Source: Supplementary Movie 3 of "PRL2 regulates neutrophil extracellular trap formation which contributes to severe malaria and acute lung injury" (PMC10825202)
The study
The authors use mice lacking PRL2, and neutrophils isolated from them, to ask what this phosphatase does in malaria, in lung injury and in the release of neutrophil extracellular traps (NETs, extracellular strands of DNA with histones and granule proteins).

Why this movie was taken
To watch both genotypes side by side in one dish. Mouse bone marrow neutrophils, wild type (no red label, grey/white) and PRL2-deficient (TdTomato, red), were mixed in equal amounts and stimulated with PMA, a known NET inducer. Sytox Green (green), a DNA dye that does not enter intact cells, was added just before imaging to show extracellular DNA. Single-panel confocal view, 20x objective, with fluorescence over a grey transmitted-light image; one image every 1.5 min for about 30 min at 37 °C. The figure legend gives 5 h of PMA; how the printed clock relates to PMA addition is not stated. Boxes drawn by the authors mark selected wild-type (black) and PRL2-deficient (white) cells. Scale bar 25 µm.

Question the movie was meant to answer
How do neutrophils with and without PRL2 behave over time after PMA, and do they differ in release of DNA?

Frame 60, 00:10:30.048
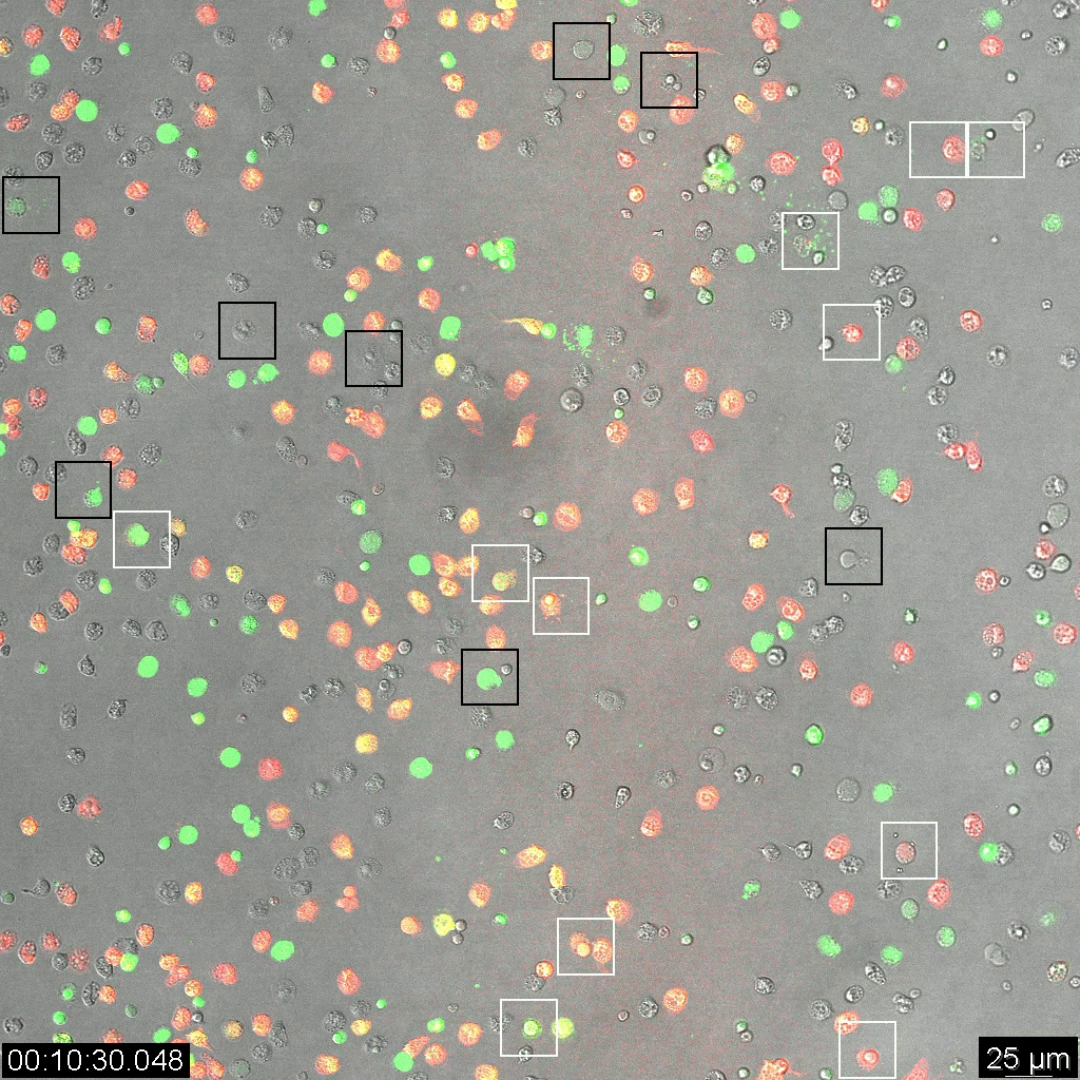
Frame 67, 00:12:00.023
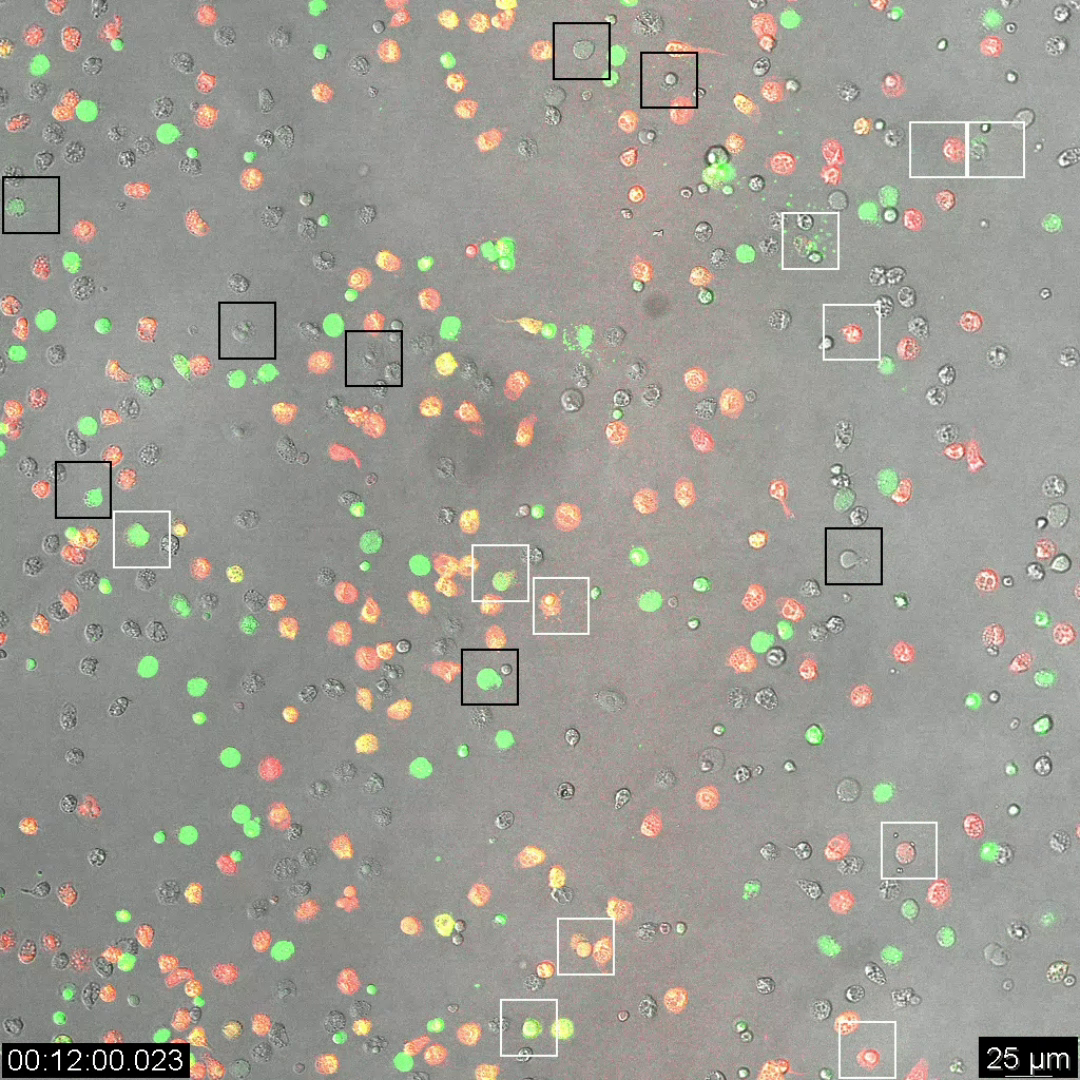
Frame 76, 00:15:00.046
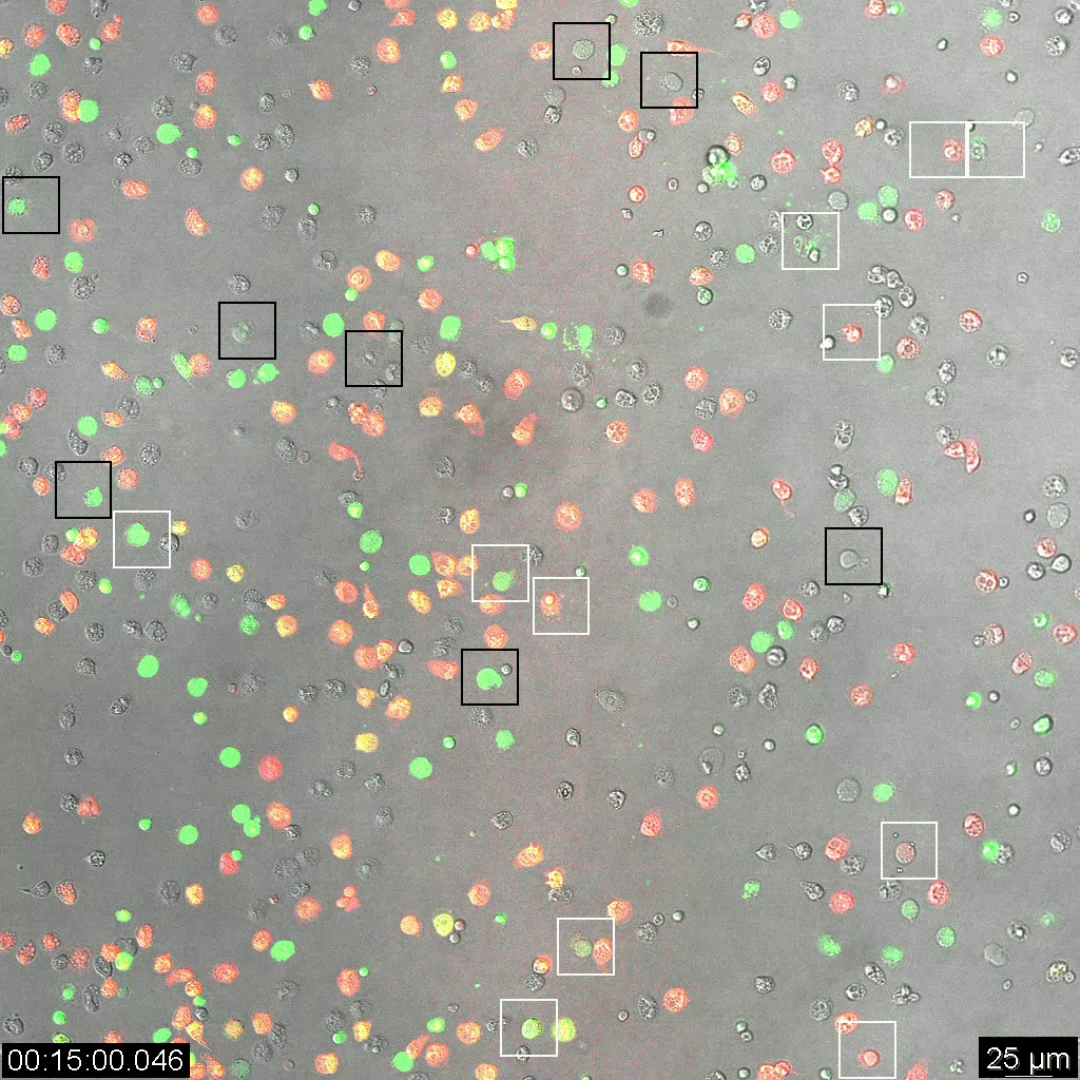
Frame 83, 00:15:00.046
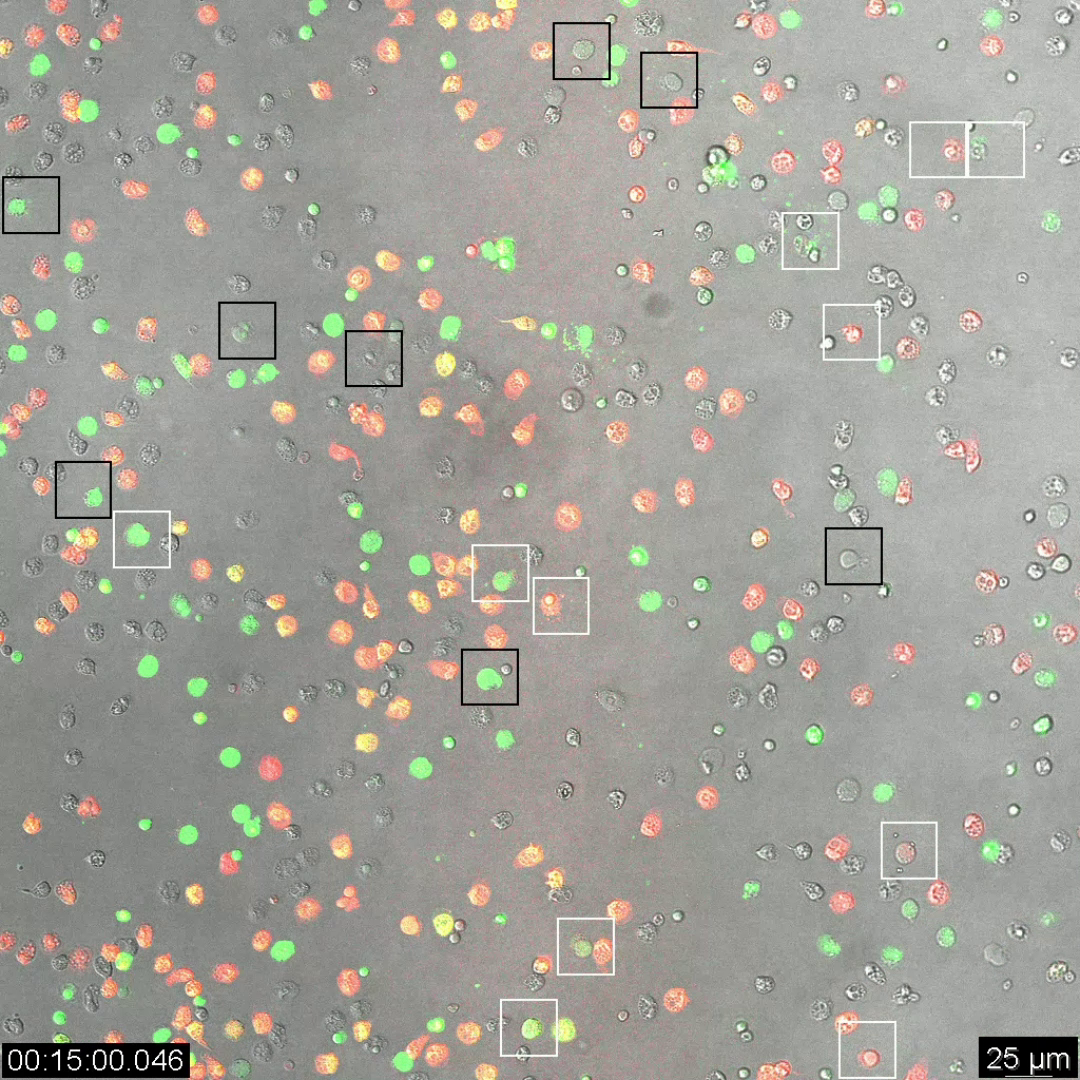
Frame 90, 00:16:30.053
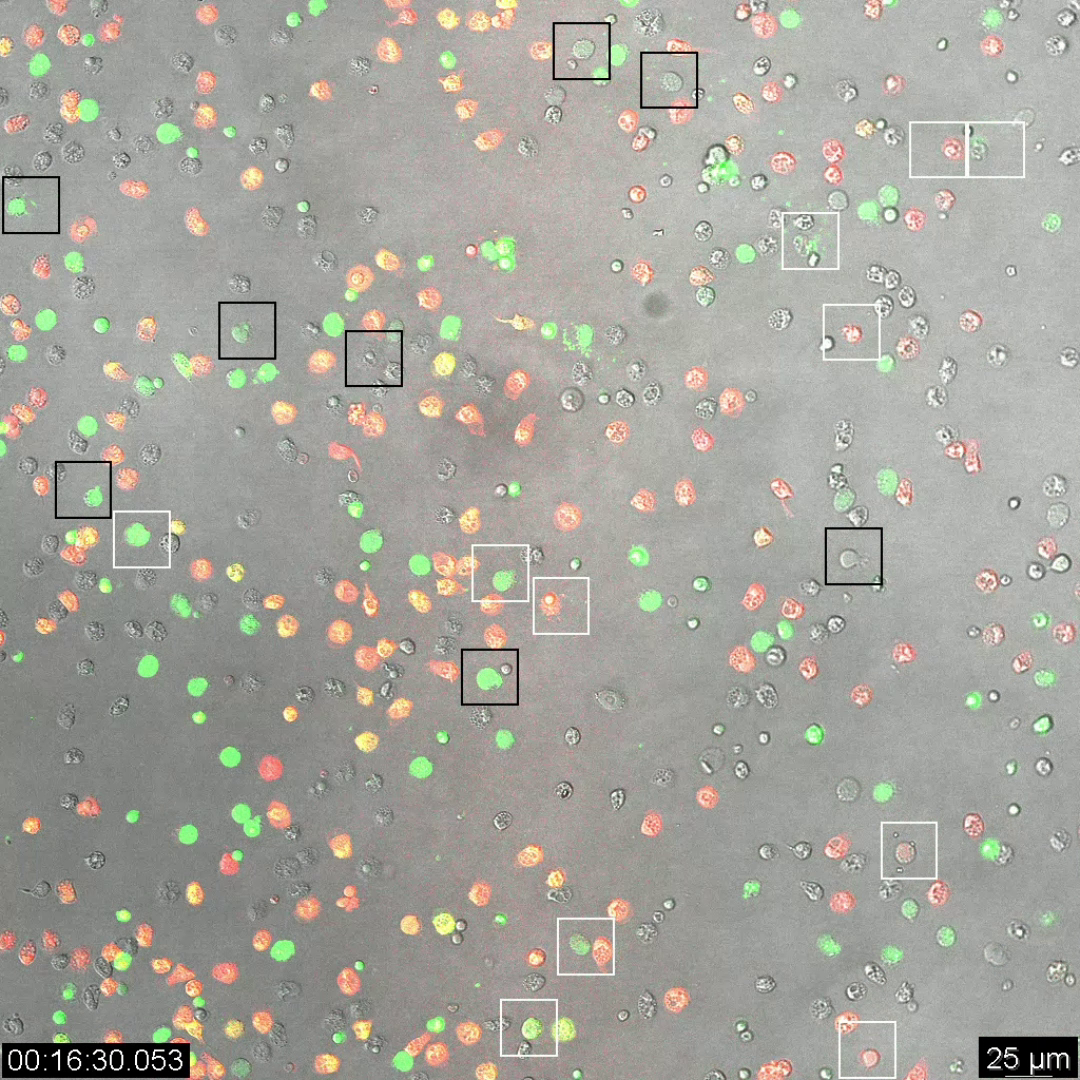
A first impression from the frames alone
Adjacent mutant cells lose TdTomato and admit Sytox in opposite orders. Seen: the left cell gains Sytox from about 10.5 min while TdTomato persists in its extension and fades gradually. Its close neighbour keeps its marker until near the end, then drops abruptly to a dim body with at most a faint Sytox tint. Several right-side mutants also lose marker first, but Sytox may be under-detected there. These two lie close together, so a field-wide detection gradient explains their difference poorly. Inference: a small pore could stain chromatin while protein is retained. Early marker loss with little staining suggests protected or still closed chromatin, little DNA, or TdTomato degradation or quenching before rupture.

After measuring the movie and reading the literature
Red-marker loss and DNA-dye entry in dying neutrophils
Two neighbouring neutrophils dying after PMA look as if they lose a red protein and take up a DNA dye in opposite orders, but one does both within about one 1.5-min image and the other only starts losing red as the movie ends, so opposite orders are not shown.

The tests that would settle order (raw channels, recording beyond 28.5 min, faster imaging, a reporter without ZsGreen) cannot be run on this file. One movie and nine usable cells are the whole evidence.

During NETosis chromatin swells, the cell rounds and the membrane ruptures (PMC6138659). A soluble red protein should then escape, while an impermeant dye enters and stains DNA. The first reader saw two neighbouring PRL2-deficient cells do this in opposite orders.

The different end states are real, but the film has only 20 independent images. In the left cell, red in the extension is falling before nuclear green rises at 10.5 min; whichever correction is used, green leads by at most 1.1 min, under one interval. It is simultaneous, not dye-first. The right cell loses half its red in the last minutes while 0 of 11 neighbours do, so focus and bleaching fail. It shows no dye beyond the green expected from its remaining red, and the movie ends there.

That expected green matters: intact mutants here read about 40, wild-type-like cells nearly zero. The reporter carries ZsGreen before TdTomato; bleed-through is the alternative. The source is untested.

Among seven timed mutants, four are red-first, two green-first and one simultaneous; these signs survive all three corrections. Two more, including the right cell, lose red without clear green. Of six red-first cells, four later stain, the right one is censored, and x=904 stays almost unstained for 12 min. That last cell counts against assuming the right one would have stained, though it lies where green is weakly displayed. Only four of nine show the enlarging round body, so I do not claim one common sequence.

Order also sorts by position: three of three on the left green-first or simultaneous, four of four on the right red-first (p=0.029, post hoc). Green falls on the right and a background stripe drifts leftward. The pair straddles this boundary. Against a pure detection artefact, x=579 loses red first yet ends as green as left-side cells, though its exact lag depends on correction.

Figure 4d pictures exactly these two cells as knockout NETs without discussing order; Supplementary Fig. 5 has no red marker to test it. The right cell is boxed as a NET without detectable dye gain, and the left ends without red, so cells already green at the start cannot be assigned a genotype from this movie. Published counts were not re-examined.

Verdict: real marker loss; opposite orders not shown. A minutes-long gap between protein loss and staining remains possible, and unproven.

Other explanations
(1) Position-dependent detection as a major contributor to order, about 45%, compatible with the best reading. For: order splits 3 of 3 left against 4 of 4 right in the timed cells; always-green cells hold about 90 on the left but drop from 64 to about 50 at x=600-800; green in intact red cells falls from 26-45 to 5-15 on the right; a background stripe moves from x=974 to about 500-560. Against: the pair is only about 50 px (27 µm) apart; x=579 becomes as green as left cells; sorting rests on 7 cells, tested post hoc.
(2) Contaminating green in mutants, about 85% present. Wild-type-like cells in the same band read about 0-2, intact mutants about 40. Source unresolved: TdTomato bleed-through or leftover ZsGreen (reporter); green/red differs 1.44-fold (median) over 85 close pairs. It does not reverse the lag sign in 7 of 7 cells, but shifts x=579 from +2.1 to +6.6 min, and an onset criterion turns x=579 negative (-3.5) under full correction.
(3) Genuinely different orders between cells, about 10%. For: signs robust to correction; x=134 and 407 green-first. Against: the left cell itself is simultaneous; position confound.
(4) TdTomato degradation or quenching before rupture, about 10%: right cell and x=904 lose red without green, so it is not excluded. Falling transmitted contrast in the right cell fits lysis better.
(5) Focus change or bleaching for the right cell, below 3% (0 of 11 neighbours).

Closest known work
Nearest opened: PMC6138659 (Neubert 2018, passages): chromatin swells, cell rounds, membrane ruptures, NETs released; same morphology, but no order of soluble-protein loss and impermeant-dye entry in passages read. PMC10418979 (passages): nuclear swelling then rupture, shot-out or cloud-like chromatin, fixed human cells; order not given. PMC7502743 (opened): states that NETosis events occur in a fixed order, starting with actin disassembly; no cytosolic marker loss. Not readable: PMC7132277 (Thiam 2020) and PMC8499660; from memory Thiam reports progressive membrane permeability before rupture, a lead that could make this known. PMC5423591 not opened. Ten searches found no TdTomato-versus-Sytox timing. Left as new: only the unproven minutes-long gap, seen in 4 of 7 timed mutant cells of one movie.

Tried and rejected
Focus or bleaching for the right cell: rejected (0 of 11 neighbours). Late tint as Sytox: not needed after correction. A single common death sequence: dropped, seen in 4 of 9. Tracking errors found by eye and excluded: x=469, x=117, 191, 903. Cells already converting at time 0 (x=636, 715, 780, 815) excluded; slow right-side red declines (x=896, 997, 1058) not counted because intact red there falls from 65 to 34-41; x=854 ends like the right cell but declined for over 10 min and is ambiguous. Onset timing abandoned as correction-sensitive. The correction assumes baseline green scales with red, which ZsGreen need not obey; the display is clipped and lossy.

